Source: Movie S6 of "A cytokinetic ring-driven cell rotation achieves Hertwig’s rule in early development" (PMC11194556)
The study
The authors ask how dividing cells in early embryos orient their division relative to cell shape. They image the anterior (AB) cell of two-cell C. elegans embryos inside the eggshell, mounted under compression so that the cell has a long and a short axis, and alter forces acting on the mitotic spindle.

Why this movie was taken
It is the opto-lin-5 condition. Blue light, delivered by imaging the GFP channel, recruits LIN-5::ePDZ::mCherry to membrane-bound PH::GFP::LOV2, a tool intended to increase cortical pulling on astral microtubules. The single panel is spinning-disc signal from the AB cell projected onto the dorsoventral/left-right plane, shown as inverted grey (dark = more signal). The GFP channel contains both GFP::tubulin (microtubules, spindle) and PH::GFP::LOV2 (membrane); LIN-5 mCherry is not shown. There are 26 frames; the printed clock runs from 00:00 to 03:20 (mm:ss), about 8 s per frame if evenly spaced. Scale bar 10 µm.

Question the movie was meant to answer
How do the orientation and length of the spindle, relative to the cell's axes, behave over time in this condition?

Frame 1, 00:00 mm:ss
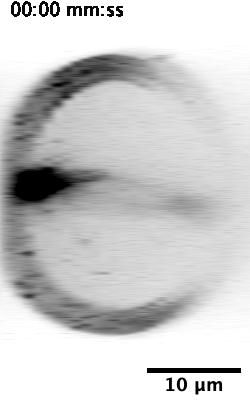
The AB cell of this two-cell embryo is setting up division with its spindle almost across its short axis, about the least favourable start for long-axis division. The compressed cell measures roughly 30 by 24 µm in this plane. GFP::tubulin marks a dense microtubule focus near one cortex, tapering inward, and a fainter focus toward the opposite side. If these are the two poles, they lie about 15–16 µm apart, on a line some 10° from the short axis. The far pole and membrane are probably dimmed and blurred by imaging depth, so the intensity difference need not mean unequal asters. Chromosomes are unlabelled, so the mitotic stage is uncertain.

In C. elegans embryos, spindle poles nucleate astral microtubules that reach the cortex, where the Gα–GPR-1/2–LIN-5 complex anchors dynein. Dynein pulls on the asters; microtubules pushing against the cortex and sliding between spindle halves can also position and elongate the spindle. PH::GFP::LOV2 outlines the membrane, where blue light should recruit LIN-5; that recruitment is not visible here. The experiment asks whether extra cortical pulling helps the spindle turn toward the long axis, or instead holds its poles near the closest cortex and stretches it there. One frame cannot yet distinguish these.

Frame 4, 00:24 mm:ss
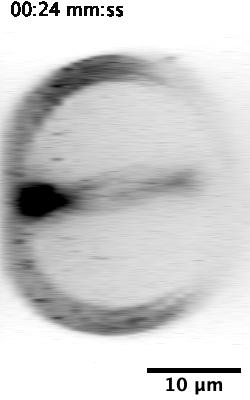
The spindle is swinging through the cell's short axis rather than settling along the long one. It starts tilted about 7° to one side, lies almost exactly across the cell by 00:16, and ends about 8° to the other side, so it has turned roughly 15° without net progress toward the long axis. The poles do not move in step: the far pole makes most of its lateral shift between 00:08 and 00:16, and the near pole jumps about 1.5 µm the opposite way in the last 8 s. GFP::tubulin fibres now span the two foci, supporting the reading that they are poles of one bipolar spindle. Pole separation falls slightly, from about 15 to 13.5–14 µm, mainly because the far pole moves inward, so the spindle is if anything shortening.

The cell outline stays put, so the spindle is turning within the cell. In the one-cell embryo, cortical dynein pulling rocks the spindle; uneven pulling on the two asters probably acts here too, though microtubule pushing or cytoplasmic flow could contribute. One swing does not establish oscillation.

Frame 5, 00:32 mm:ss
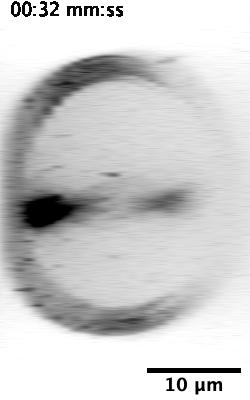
The whole spindle is now shifting sideways along the cell's long axis as well as rocking. Both poles move the same way in these 8 s, the near one by about 1 µm and the far one by about 2–2.5 µm. The spindle's midpoint crosses to the other side of the cell centre, while its tilt falls from about 8° to 5°, back toward the short axis.

A shared shift suggests a net sideways force on the two asters, and the larger far-pole movement supplies the turn. Unequal cortical dynein pulling could do this, with a brief imbalance in engaged motors; about 0.3 µm/s is plausible for it, but pushing or flow is not excluded.

The spindle is also compacting: its poles come about 1 µm closer, to 12.5–13 µm, both farther from their nearest cortex. GFP::tubulin brightens in the far half and now forms two half-spindles around a poorer middle, where unlabelled chromosomes would sit. The spindle is probably tightening as it matures toward metaphase after being stretched wide, although tipping along the unseen anterior–posterior axis could also foreshorten it. There is no anaphase-like stretching yet.

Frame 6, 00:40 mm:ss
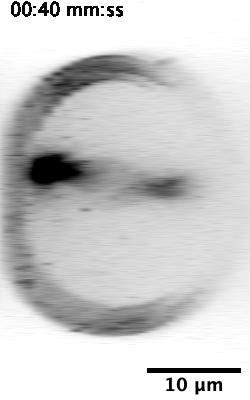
The spindle has reversed direction: it is swinging back along the cell's long axis and rocking through the short axis again. Both poles move the same way, but this time the near pole leads, covering roughly 4 µm in 8 s (about 0.5 µm/s) while the far pole moves about 1.5 µm. The midpoint crosses back over the cell centre, and the tilt passes from about 5° on one side to 8° on the other, close to where the movie began. The cell outline stays still.

Two opposite swings make back-and-forth rocking more likely than a single drift, and weaken steady turning toward the long axis. In one-cell embryos, pulling by cortical dynein on opposite sides of an aster alternates, with motors that are winning staying engaged longer; something similar probably moves the near aster here, dragging the far pole through the shared spindle.

Pole separation remains about 12–13 µm, so the apparent shortening persists and elongation has not begun in this projection.

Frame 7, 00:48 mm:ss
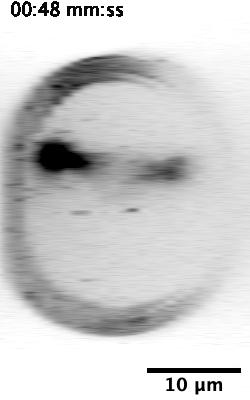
The spindle is now being carried bodily toward one end of the cell's long axis, without turning. Both poles continue in the direction of the last swing, but the near pole has slowed to about 1.5 µm in 8 s (roughly 0.2 µm/s) and the far pole now keeps pace. The tilt therefore stays at 7–8° from the short axis, while the midpoint moves from about 2 to 3.5 µm off the cell centre.

Matched movement suggests that both asters feel a net force in the same direction, probably because cortical dynein is temporarily winning on that side; pushing or flow could contribute. Because the pull is similar at both ends, it displaces the spindle rather than giving it the torque needed to turn toward the long axis.

The near pole also draws about 1 µm inward from its nearest cortex, so it is not held fast there. Pole separation is about 12 µm, still without elongation in this projection.

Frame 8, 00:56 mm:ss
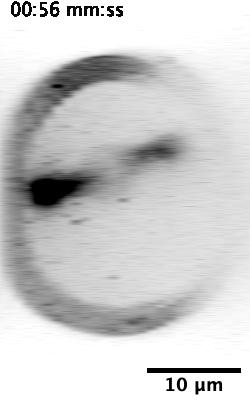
The spindle has switched from being carried sideways to turning sharply, as its two poles now move in opposite directions. In 8 s the near pole travels about 4 µm back toward the cell's middle (roughly 0.5 µm/s), while the far pole continues its earlier way by about 2 µm. The spindle swings some 27°, from 7° on one side of the short axis to about 20° on the other, its largest tilt so far, while its midpoint shifts by less than 1 µm.

Opposed movement means the asters feel a torque. Probably the cortical dynein that was winning on the near aster lost its grip and motors on the opposite side took over, while the far aster's pull persisted; pushing or flow could still contribute. The near pole also moves about 1 µm closer to its nearest cortex.

The growing tilt could begin a turn toward the long axis or be a larger rock; the spindle remains far closer to the short axis. Pole separation, about 13 µm, shows no clear elongation.

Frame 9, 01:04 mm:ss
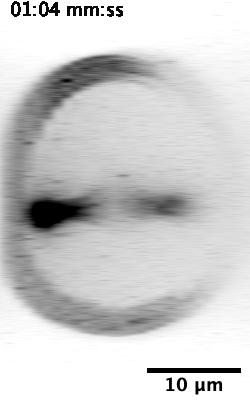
The large tilt was a rock, not the start of a long-axis turn: the spindle has swung back from about 20° to roughly 4° from the short axis. The far pole reverses and travels about 6 µm in 8 s (roughly 0.75 µm/s, its fastest move yet), while the near pole continues its previous way by about 2.5 µm. The midpoint therefore shifts about 4 µm and crosses the cell centre again, within an unchanged cell outline.

The near aster reversed one frame earlier and the far aster has now followed. That lag suggests the asters experience partly separate cortical force imbalances, so turning comes from their being out of step and sideways shifts from their agreement. Dynein engaging and releasing on opposite sides probably drives this, with the shared spindle also dragging the lagging pole; pushing or flow remains possible.

The near pole stays close to its cortex while sliding along it. Pole separation is about 13 µm, so clear elongation still has not begun.

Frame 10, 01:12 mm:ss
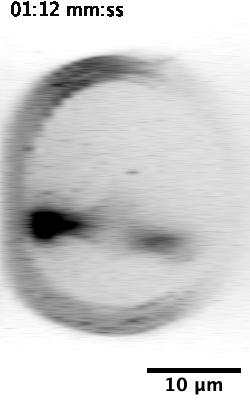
The far aster is now leading the spindle toward the opposite end of the long axis from the one it approached at 00:48. Both poles keep moving in their 01:04 direction, but the far one covers about 4 µm in 8 s (roughly 0.5 µm/s) and the near one only about 1 µm. This unequal movement both displaces and turns the spindle: its midpoint goes from about 1.5 to 4 µm off the cell centre, and its tilt swings through the short axis, from about 4° on one side to 8–9° on the other.

Cortical dynein on this side probably now dominates at both asters, more strongly at the far one, although pushing or flow could contribute. If the depth slices were taken in sequence, some of the tilt and pole lag could reflect sampling time.

The near pole still slides beside its cortex. Pole separation, about 12 µm, shows no elongation, so strong movements continue without lasting long-axis alignment.

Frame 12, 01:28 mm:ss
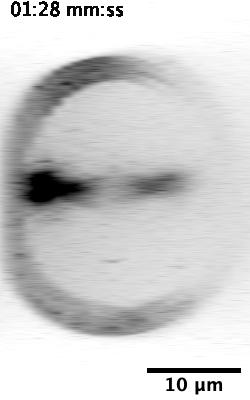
The spindle has reversed again and swung back through the cell centre, speeding up as it went. Both poles turned together by 01:20, covering about 1 µm (near) and 2 µm (far), then 3 and 4 µm in the next 8 s, when the far pole reached roughly 0.5 µm/s. The midpoint passed from about 4 µm on one side of the centre to 1 µm beyond it. Because the far pole led, the tilt fell from 8–9° to about 1°, almost exactly across the short axis.

A slow start followed by faster travel fits cortical dynein losing grip on one side while motors opposite engage cooperatively, though microtubule elasticity or pushing could also drive the return. Repeated reversals now make rocking the best description, without net turning toward the long axis.

The near aster slightly broadens and notches beside its cortex, perhaps from pulling on its centrosome, though blur is possible. Pole separation, about 12–12.5 µm, still shows no clear elongation.

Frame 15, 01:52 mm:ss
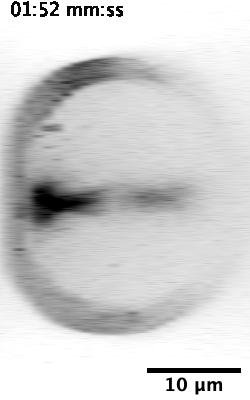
The spindle's rocking has become much gentler, leaving it almost across the short axis near the cell centre. By 01:36 the far aster reverses by about 1.5 µm while the near one barely moves; both then drift the same way to 01:44, before the near aster continues by about 1 µm and the faint far one returns slightly. Tilt stays within about 6° and ends near 2°. Poles that recently moved 3–6 µm per frame now move about 1.5 µm or less, so cortical forces on each aster's two sides are probably closer to balance, though a pause between swings is possible.

The near aster now flattens and splays into a bar some 4 µm wide beside its cortex, strengthening the earlier hint of deformation. In one-cell embryos, cortical pulling flattens and fragments the centrosome late in mitosis; that may be starting here, but without a centrosome marker it is a guess. Separation remains about 12–13 µm, without clear elongation.

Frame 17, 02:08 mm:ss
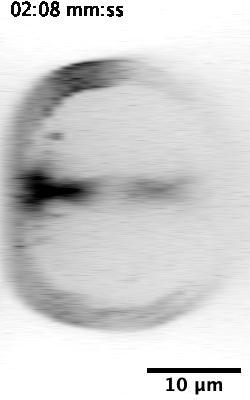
The near aster is now moving outward and settling against its closest cortex, while the cell's two long-axis ends begin to flatten. Both poles first shift together by about 1 µm along the long axis, then sideways motion nearly stops by 02:08, leaving the spindle within about 1–2° of the short axis. In those last 8 s the near aster advances about 0.6 µm into the membrane signal with its half-spindle, and its splayed bar persists at roughly 4.5 µm, so its flattening looks real.

The GFP::tubulin-poor gap between the halves widens slightly, from about 2–3 to 3 µm. This may be the first stretch along the short axis, perhaps early anaphase. Cortical dynein pulling probably contributes, although sliding in the central spindle could also separate the halves; the far pole is too faint to confirm elongation.

PH::GFP::LOV2 signal fades over both long-axis ends, facing the spindle's equator, and the cell becomes about 0.5 µm shorter. A change at both ends of the plane that bisects the spindle suggests that an equatorial ring is beginning to tighten the cortex.

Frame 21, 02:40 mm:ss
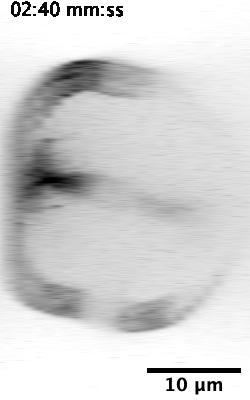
The spindle is now most likely elongating across the short axis, as in anaphase, while a shallow furrow forms at both long-axis ends. The GFP::tubulin-poor gap widens by about 1 µm, to 4 µm, and the half-spindle centres move apart from roughly 10 to 11.5 µm. The far half moves outward while the near one stays beside its cortex, supporting the stretch suspected at 02:08. Cortical pulling and central-spindle sliding both remain possible causes. The near aster thins and spreads along the cortex to about 7 µm, probably as its centrosome is pulled apart.

The membrane signal at one end splits into two patches, and the facing end stops abruptly and flattens too. Each pale interval faces the spindle's equator, the cell shortens to about 29 µm by 02:24, and by 02:40 one end is indented about 1 µm. This fits early cytokinesis, set by the short-axis spindle.

Tilt stays within 2–3° until 02:32, then reaches some 13° in 8 s. The indented end shifts slightly the same way, so this may be more than another rock; chiral cortical flows, which skew the AB spindle in other embryos (PMC7394549), may contribute.

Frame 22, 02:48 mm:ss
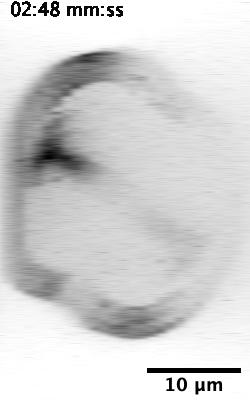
The dividing AB cell is now turning its spindle and its young furrow together. The spindle halves move in opposite directions, each by about 2.5 µm, taking the tilt from some 13° to 30–35° from the short axis, the largest so far. The half-spindle centres reach roughly 13.5 µm apart, so elongation seems to continue, although the far half is faint.

The indentation at one long-axis end deepens to about 1.5 µm and moves about 3 µm around the cell toward the near-aster side, with membrane patches on both sides moving the same way. The opposite end slopes inward too. The two indentations face each other across the spindle's equator, within about 10° of perpendicular to the turning spindle. The cell also lengthens from about 29.5 to 31 µm.

Earlier swings left the cortex still, so this is not another rock: probably the cortex and spindle are rotating as one body. Cortical flow is a plausible drive, since compressed one-cell embryos develop rotational cortical flow as they divide (PMC6803361) and chiral flow skews the AB spindle (PMC7394549), but unequal dynein pulling could add to it. An arm of the near aster still trails along the cortex, consistent with continued pulling.

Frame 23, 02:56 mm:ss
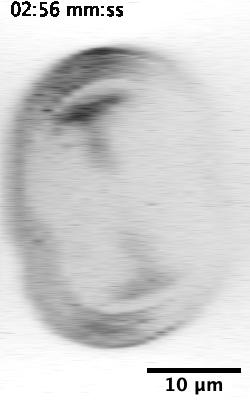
The spindle has broken out of its short-axis position and turned most of the way toward the long axis, and the furrow has travelled with it. Both poles move about 6 µm in opposite directions in 8 s (roughly 0.8 µm/s), turning the spindle some 40° in the same sense as before, to within about 20° of the long axis.

The indentation leaves the long-axis end and reappears as a kink on the cortex the near aster left, roughly 30° farther around the cell and still facing the spindle's equator to within about 15°. This is most simply one furrow carried round as the whole cell rotates, although one 8 s step cannot exclude a new furrow forming beside the turned spindle. The cell lengthens to about 32.5 µm, as if the axis along which it is dividing now has room to stretch.

The far aster is now also a bar, several micrometres wide like the near one. The poles lie about 19–20 µm apart, close to the cell's short inner width, so a spindle this long would fit poorly across the cell. Elongation could add leverage to a rotation started by cortical flow. Both bars lie parallel to the end caps, consistent with dynein pulling there.

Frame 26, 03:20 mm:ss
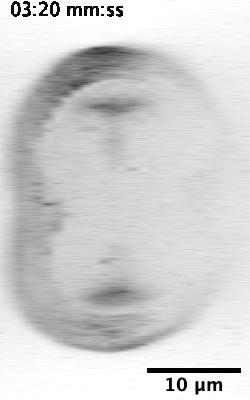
The spindle has finished turning and holds along the cell's long axis while the furrow deepens beside its middle. Its tilt from that axis falls from about 18° to 6° by 03:04 and 1° by 03:12, then stays there. Pole separation remains about 19.5–20 µm, so elongation has nearly stopped, and the cell settles at about 33 µm long. A 20 µm spindle and its dividing cell fit lengthwise but would be cramped across the short axis, so shape probably helps stabilise them; balanced dynein pulling toward both end caps or weakening late-mitotic forces could also end the motion.

Both asters stay flattened into bars across the spindle axis, consistent with pulling spread over each cap. GFP::tubulin fades in the stem behind the near aster, probably as the half-spindle disassembles.

The membrane folds about 3 µm inward beside the spindle's middle, with bright specks at its edge. The fold stays there once the spindle stops, continuing the kink seen at 02:56, so furrow and spindle come to rest together. The opposite cortex is too faint to show whether ingression is one-sided.

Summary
In the AB cell, microtubule asters link the spindle to the cortex, where LIN-5-anchored dynein can pull on them, while the contractile cortex divides the cell and can itself move.

From 00:00 to about 01:28 the spindle rocked repeatedly through the short axis. Tilt reached about 20° at 00:56 and reversed by 01:04, while the poles sometimes moved together and sometimes oppositely, at up to 0.75 µm/s. This fits alternating dynein pulling, though forces were not measured.

Rocking calmed by 01:52, still near the short axis. From 02:08 to 02:40 the near aster spread along its cortex, the spindle halves separated, probably in anaphase, and shallow furrows formed at both long-axis ends, facing the spindle's equator.

Spindle and furrow then turned together. Tilt grew from about 13° (02:40) to 30–35° (02:48) and 70° (02:56). The spindle, now 19–20 µm long, lay along the long axis by 03:12, with the furrow folding inward beside its middle at 03:20.

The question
The movie answers the descriptive question clearly for orientation and partly for length. The spindle rocked around the short axis (00:00–01:28), stayed near it until 02:32, then aligned with the long axis within about 40 s (02:32–03:12).

Projected pole separation fell from about 15 to 11–13 µm during early rocking. Elongation was suspected from 02:08 and evident by 02:56 (19–20 µm), so it probably began before the main turn; the faint far pole and single projection leave its exact course uncertain.

Early furrowing also preceded the turn, and the furrow kept facing the spindle's equator, within about 15°, as both moved. This points to rotation of the whole dividing cell, more than a spindle swinging inside a still cortex. Among the companion embryos, another opto-lin-5 cell also turned late, whereas one with myosin also impaired (nmy-2(ts)) stayed across the short axis without furrowing. An L4440 control began obliquely and also aligned late, reaching only about 16 µm. These single embryos suggest that extra pulling lengthens the spindle without aligning it early, and that the late turn needs myosin; they do not prove it.

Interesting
1. Both asters became bars several micrometres wide across the spindle axis. Pulling distributed over the cortex may spread the centrosomes. The shape change is clear by 02:56, its cause only likely. Imaging a centrosome marker with and without dynein or LIN-5 depletion would test it.

2. The furrow appeared at both long-axis ends before the turn, then moved around the cell with the spindle. Rotation of cortex and spindle as one body is the simplest reading; a new furrow forming beside the turned spindle is less likely but possible, since the largest step fell between two frames. Faster imaging of myosin with cortical landmarks would tell.

3. The cell shortened along its long axis from about 30 to 29 µm as the furrows formed (01:44–02:24), then lengthened to 33 µm during the turn (02:40–03:04). The dividing cell may be squeezed by its own ring when lying across the short axis and gain room by rotating, so shape change in cytokinesis could help drive alignment. Confidence is moderate for the timing and low for the cause. Blocking the ring or the rotation while measuring three-dimensional shape would test this.

